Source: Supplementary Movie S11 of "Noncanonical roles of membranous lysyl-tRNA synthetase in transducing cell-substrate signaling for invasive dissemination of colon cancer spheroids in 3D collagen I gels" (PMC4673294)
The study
The authors change KRS levels in human colon cancer cells, mainly HCT116, and study cell adhesion, signalling and the behaviour of spheroids embedded in 3D collagen I gels.

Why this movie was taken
It belongs to a pair comparing ERK1/2 activity in living parental and KRS-suppressed cells. This one should be HCT116 clone shKRS2-1, stably expressing shRNA against KRS, on laminin-coated glass (2D) in medium with 2% serum. The cell was transfected with a FRET-based ERK biosensor; activity was quantified as the FRET/CFP ratio. The meaning of the displayed colours is not stated, and there is no visible colour key. One panel, Nikon Ti-E inverted microscope. Timing is unclear (the legend says "every minute for 30 sec"); no clock or scale bar is visible.

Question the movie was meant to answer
How does the ERK biosensor signal behave over time in a cell with reduced KRS on laminin?

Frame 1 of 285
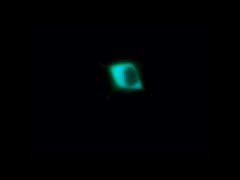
This HCT116 colon cancer cell is attached to laminin and carries an ERK biosensor. In sensors of this type, ERK phosphorylates a substrate segment, which folds onto a phosphopeptide-binding domain and brings the donor and acceptor fluorophores together, so FRET rises; phosphatases reverse it. Laminin normally engages integrins and the 67-kDa laminin receptor, and adhesion signalling through FAK and Src feeds Ras-Raf-MEK-ERK, in a line that already carries mutant KRAS. KRS charges tRNA with lysine, but in other work laminin also sends it to the plasma membrane, where it stabilises the laminin receptor. The experiment asks whether a cell with KRS knocked down, as this one should be, can sustain or vary its ERK activity on laminin.

At the start the cell is compact and angular, with no broad lamella visible, but very faint, narrow processes already reach out from three of its corners, probably marking its main grips. The biosensor fills the cytoplasm and is much weaker in a large oval that is probably the nucleus, as expected if the sensor carries a nuclear export signal. The nucleus lies off-centre, with most cytoplasm gathered on one side, where the stronger signal probably reflects thickness. The display probably codes the FRET/CFP ratio as hue and sensor amount as brightness, a format used for this kind of sensor (PMC5148048): every hue is fully saturated, and the companion movie, which should be the parental cell, lies in the warmer part of the scale. If warm means a high ratio, as is usual, and both movies share one scale, this cell starts with comparatively low ERK activity.

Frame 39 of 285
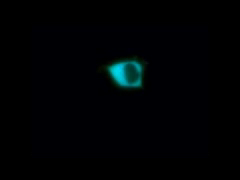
The cell stays attached but redistributes its cytoplasm and adhesions without moving off. On the nuclear side, the slanted edge fills out: biosensor-bearing cytoplasm gathers at the upper corner, while the lower corner draws in. Faint processes show outside that upper corner from early in the interval, as the thin processes that reached out from the two lower corners at the start disappear; the opposite cytoplasmic end keeps its faint process and tapers. This probably reflects local Rac- and Arp2/3-driven actin protrusion at the upper corner while adhesions at the lower corners release or retract under myosin tension, so reduced KRS, if this is the knockdown cell, has not abolished edge dynamics on laminin. The weakly labelled oval keeps its shape as it shifts slightly toward the upper edge, supporting its identity as the nucleus.

The biosensor ratio falls throughout the cytoplasm, fastest at the start and then more slowly, without reaching a plateau. On the usual warm-is-high scale this means falling ERK activity, perhaps as the cell settles after handling, but acceptor bleaching would also lower the ratio.

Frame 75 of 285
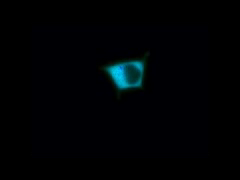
The cell is reaching outward from its corners while its body stays in place. A faint process appears below the lower cytoplasmic corner by mid-interval. Another then lengthens steadily from the upper nuclear-side corner, and the opposite tip stays drawn out. These corners fill out as their processes grow, which favours actin-driven extension over retraction fibres. The straight to slightly concave edges between them suggest contractile tension held at a few adhesions. The nucleus broadens slightly toward its near edge, perhaps under that tension.

A small juxtanuclear patch with a lower ratio than the cytoplasm around it also emerges and persists. The patch remains well labelled, so a compartment that alters the fluorophores, such as lysosomes quenching an acid-sensitive acceptor, or donor-channel autofluorescence is likelier than local ERK signalling, since a soluble sensor would diffuse away. The fine mottling that follows probably includes pixel noise in the ratio.

The cell-wide ratio keeps falling, so the cell is probably losing ERK activity just as it protrudes. In other epithelial cells, protrusions were found to trigger ERK pulses (PMC6220176); none follows here. Acceptor bleaching could still produce the fall.

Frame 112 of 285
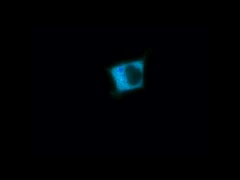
The cell is shifting its protrusive effort between corners while staying anchored. The drawn-out cytoplasmic tip shortens, mostly in the second half, while the narrow process at the lower corner broadens early into a faint, fan-like sheet and the cytoplasm behind it fills out. This fits branched actin growth at one corner and myosin-driven withdrawal at the other, probably as adhesions weaken there. The upper nuclear-side process persists but becomes fainter. The nucleus now presses against its near edge, where the cytoplasmic rim has thinned, perhaps moved by the changing tension.

The juxtanuclear patch becomes larger and more distinct. It has a lower ratio than its surroundings but is not dimmer, so simple exclusion of the sensor cannot explain it; clustered acidic organelles that quench the acceptor, or autofluorescence in the donor channel, are likelier.

The ratio falls steadily throughout the cytoplasm at about the pace of the previous interval, with no visible pulse or front. A slow, cell-wide loss of ERK activity would do this, and so would progressive acceptor bleaching. The spreading fan brings no detectable rise in ERK activity.

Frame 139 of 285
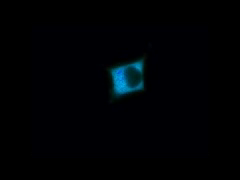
The cell is stretching along a diagonal between its lower cytoplasmic corner and its upper nuclear-side corner. The faint fan at the lower corner narrows to a point, mainly in the second half, as biosensor-bearing cytoplasm fills its base. The opposite corner also sharpens, while its outer process looks shorter or fainter. Probably, branched-actin spreading has given way to tension on a few adhesions, with cortical actomyosin holding the edges between them straight or slightly concave. The cell therefore still grips laminin and elongates, without clear net migration. The nucleus settles slightly lower and remains against its thin-rimmed edge.

The juxtanuclear patch stops growing and becomes less compact, while small areas with a similar low ratio appear along the nuclear margin. Such rearrangement favours a moving organelle cluster over a fixed ERK signalling site, though changing focus could contribute.

The fall in the cytoplasmic ratio nearly stops, again without a pulse, so ERK activity shows no clear response to this reshaping and may have reached a low steady level.

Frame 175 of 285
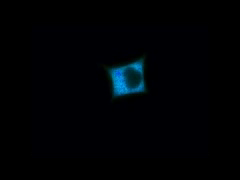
The cell re-extends the cytoplasmic tip it had earlier withdrawn, so its grip shifts from one diagonal stretch to tension across all four corners. From about mid-interval the upper cytoplasmic corner grows a faint, tapering process outward, and late on the lower nuclear-side corner sharpens too. Meanwhile the lower cytoplasmic process thins and its faint distal end fades, while cytoplasm fills its base. Probably new actin-driven protrusions form adhesions on laminin as older ones release, with actomyosin keeping the edges between them concave. The body hardly moves, so balanced traction without a lasting front could explain why these dynamics do not become migration.

The juxtanuclear patch persists near its old position, while weaker areas beside the nucleus come and go, still fitting a mobile organelle cluster.

The biosensor balance drifts a little further the same way across the cytoplasm, without marking the growing corner. That gives no evidence of a local ERK response, although bleaching could mask a small one.

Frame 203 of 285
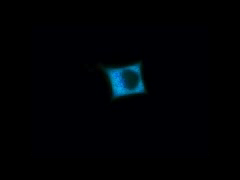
The cell transfers its load onto the opposite diagonal, between the upper cytoplasmic tip and the lower nuclear-side corner. The tip's faint process lengthens early and its base then fills, while the upper nuclear-side corner draws inward, mostly in the second half. Probably a new adhesion on laminin bears traction first, and actomyosin then pulls in the corner whose adhesions are weakening or sliding. The nucleus shifts toward the growing tip and the nearby edges lean with it, while both lower corners stay nearly fixed, so this is cell deformation and not stage drift. The nucleus is probably carried by the rebalanced cytoskeletal tension. This is the clearest polarised shift so far, but with two corners still anchored it is not yet migration.

The juxtanuclear patch moves with the cytoplasm and becomes less distinct, while a similar area holds along the nuclear margin, fitting redistribution of organelles.

The overall biosensor balance barely changes, so this remodelling brings no detectable ERK pulse or gradient.

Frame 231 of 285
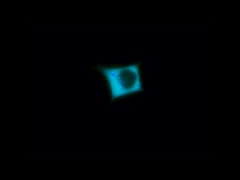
The cell is beginning to carry its body toward the upper cytoplasmic tip, by only about 7% of its width. The tip's base thickens with cytoplasm and its flanking edge becomes more concave, while both nuclear-side corners draw inward and the nucleus follows. The lower nuclear-side corner, previously nearly fixed, now gives way, whereas the lower cytoplasmic corner stays anchored and extends slightly. Probably, traction from the tip is pulling against rear adhesions that are sliding or releasing, an early and still small step toward migration.

The biosensor ratio now rises throughout the cytoplasm, from early in the interval and most steeply in its middle, regaining about 40% or more of the earlier fall. Bleaching cannot by itself restore a ratio, so a cell-wide recovery of ERK activity is the likelier reading on the usual warm-is-high scale, although focus or background could contribute. The rise follows the tip's extension, which would fit protrusion and adhesion feeding ERK, as found in other epithelial cells (PMC6220176), but one coincidence cannot show cause.

The juxtanuclear patch contracts to a compact spot that only partly follows this change, and the area along the nuclear margin fades, still favouring mobile organelles.

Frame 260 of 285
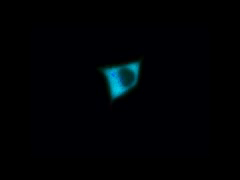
The cell gives up one of its four grips on laminin and becomes nearly three-cornered. The lower nuclear-side corner draws in progressively from early in the interval and by the middle is rounding into a smooth edge that follows the nucleus, probably because its adhesions have let go and cortical actomyosin pulls the freed edge taut. The upper nuclear-side corner then reverses its earlier withdrawal, pushing outward mostly in the second half with a faint process ahead of it. Slackened tension or freed cytoplasm could favour this new protrusion, though the sequence alone does not prove a link.

The lower cytoplasmic corner still holds, while the faint process beyond the upper cytoplasmic tip pulls back late in the interval. The earlier suggestion of incipient migration toward that tip is therefore weakened: the cell detaches locally but sustains no single front.

The biosensor ratio rises slightly further in the first third, then starts to slip back, without a local difference at either the releasing or the growing corner. The recovery was therefore not a brief transient, but it has ended, probably with ERK activity still below its starting level. The new protrusion brings no fresh rise. The compact juxtanuclear spot persists.

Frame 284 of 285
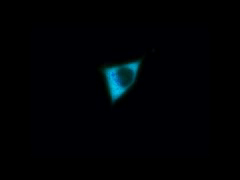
The cell completes its change from four grips on laminin to three. The edge freed at the lower nuclear side keeps flattening until it runs almost straight between the two remaining corners, close against the nucleus, while the nucleus shifts slightly toward the main cytoplasm. Cortical actomyosin is probably tightening this unanchored edge. The lower cytoplasmic corner fills out and lengthens, mainly in the second half, and the upper nuclear-side corner extends its faint, narrow process further. The upper cytoplasmic tip holds without advancing. With its ends pulling in different directions, the cell reshapes but does not migrate: over the whole movie its centre has moved only about 15% of its width.

The juxtanuclear spot becomes more diffuse, then compact again, while the area along the nuclear margin strengthens late, still fitting mobile organelles, although focus may contribute.

The biosensor ratio slips back down across the cytoplasm, with no pulse or difference at the growing corners; about a third of the recent recovery is now lost. On the usual warm-is-high scale, this cell's ERK activity therefore fell slowly, partly recovered and is falling again. What KRS loss contributes cannot be read from this cell alone.

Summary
This HCT116 cell, probably the KRS-knockdown clone, grips laminin at a few corners. Actin probably extends these corners while actomyosin pulls the edges between them straight or concave. The compact, angular cell of frame 1 sends out longer processes by frame 75 and stretches across four corners by frame 175. Between frames 175 and 231 its nucleus and body shift slightly toward the upper cytoplasmic tip, but that tip then stops advancing and its outer process pulls back. The lower nuclear-side corner withdraws, leaving a three-cornered cell by frame 284. The cell thus remodels its attachments while its centre moves only about 15% of its width.

Its ERK biosensor, largely excluded from the nucleus, reports the balance between ERK phosphorylation and phosphatase activity through FRET. The display probably codes the FRET/CFP ratio as hue, as is common for such sensors (PMC5148048). On the usual scale, where warmer hues mean a higher ratio, the ratio falls steadily from frame 1 to about 120, stays low until about 205, regains nearly half of the loss by about 241, then slips back through frame 284. Real elapsed times are unknown, so frame numbers stand in for time.

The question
The movie answers the question in part. In this cell the ERK signal changes slowly and throughout the cytoplasm, with one partial recovery (frames 205–241) and no travelling front or local rise at growing corners. Acceptor bleaching could add to the fall but cannot explain the recovery. The companion movie, which should be the parental cell, behaves differently: its display lies in the warmer part of the scale and swings down and up repeatedly, with high points near frames 80, 160 and 250. If both movies share scale and timing, ERK activity in the knockdown cell is lower and lacks these repeated swings. The missing colour key, the uncertain cell identities and one main cell per movie keep this from being a measure of what KRS loss does; raw FRET/CFP ratios from many matched cells would be needed.

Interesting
First, the ratio recovers (frames 205–241) after the upper tip has extended and while the nuclear-side corners withdraw. In other epithelial cells protrusions trigger ERK pulses (PMC6220176), yet the protrusions at frames 57–112 and after 247 bring no rise here. Confidence in a link is low. A phosphorylation-dead sensor, a MEK inhibitor and simultaneous paxillin imaging would test it.

Second, the cell repeatedly extends and withdraws corners without keeping one front (frames 75–284), whereas the bright cell in the companion movie moves its centre by about 60% of its own width over the same number of frames. Reduced KRS might weaken adhesion maturation or polarity, but cells vary and this is a single pair. Tracking many parental, knockdown and KRS-rescued cells with traction force microscopy would help.

Third, a juxtanuclear patch with a lower ratio but undiminished brightness stands out by frame 75, persists, and is joined by a similar area along the nuclear margin, strong at frame 284. The companion cell has a low-ratio spot beside its nucleus too, so this is unlikely to come from KRS loss. Acidic organelles that quench the acceptor, or autofluorescence, seem moderately likely. LysoTracker, bafilomycin and untransfected cells would distinguish them.

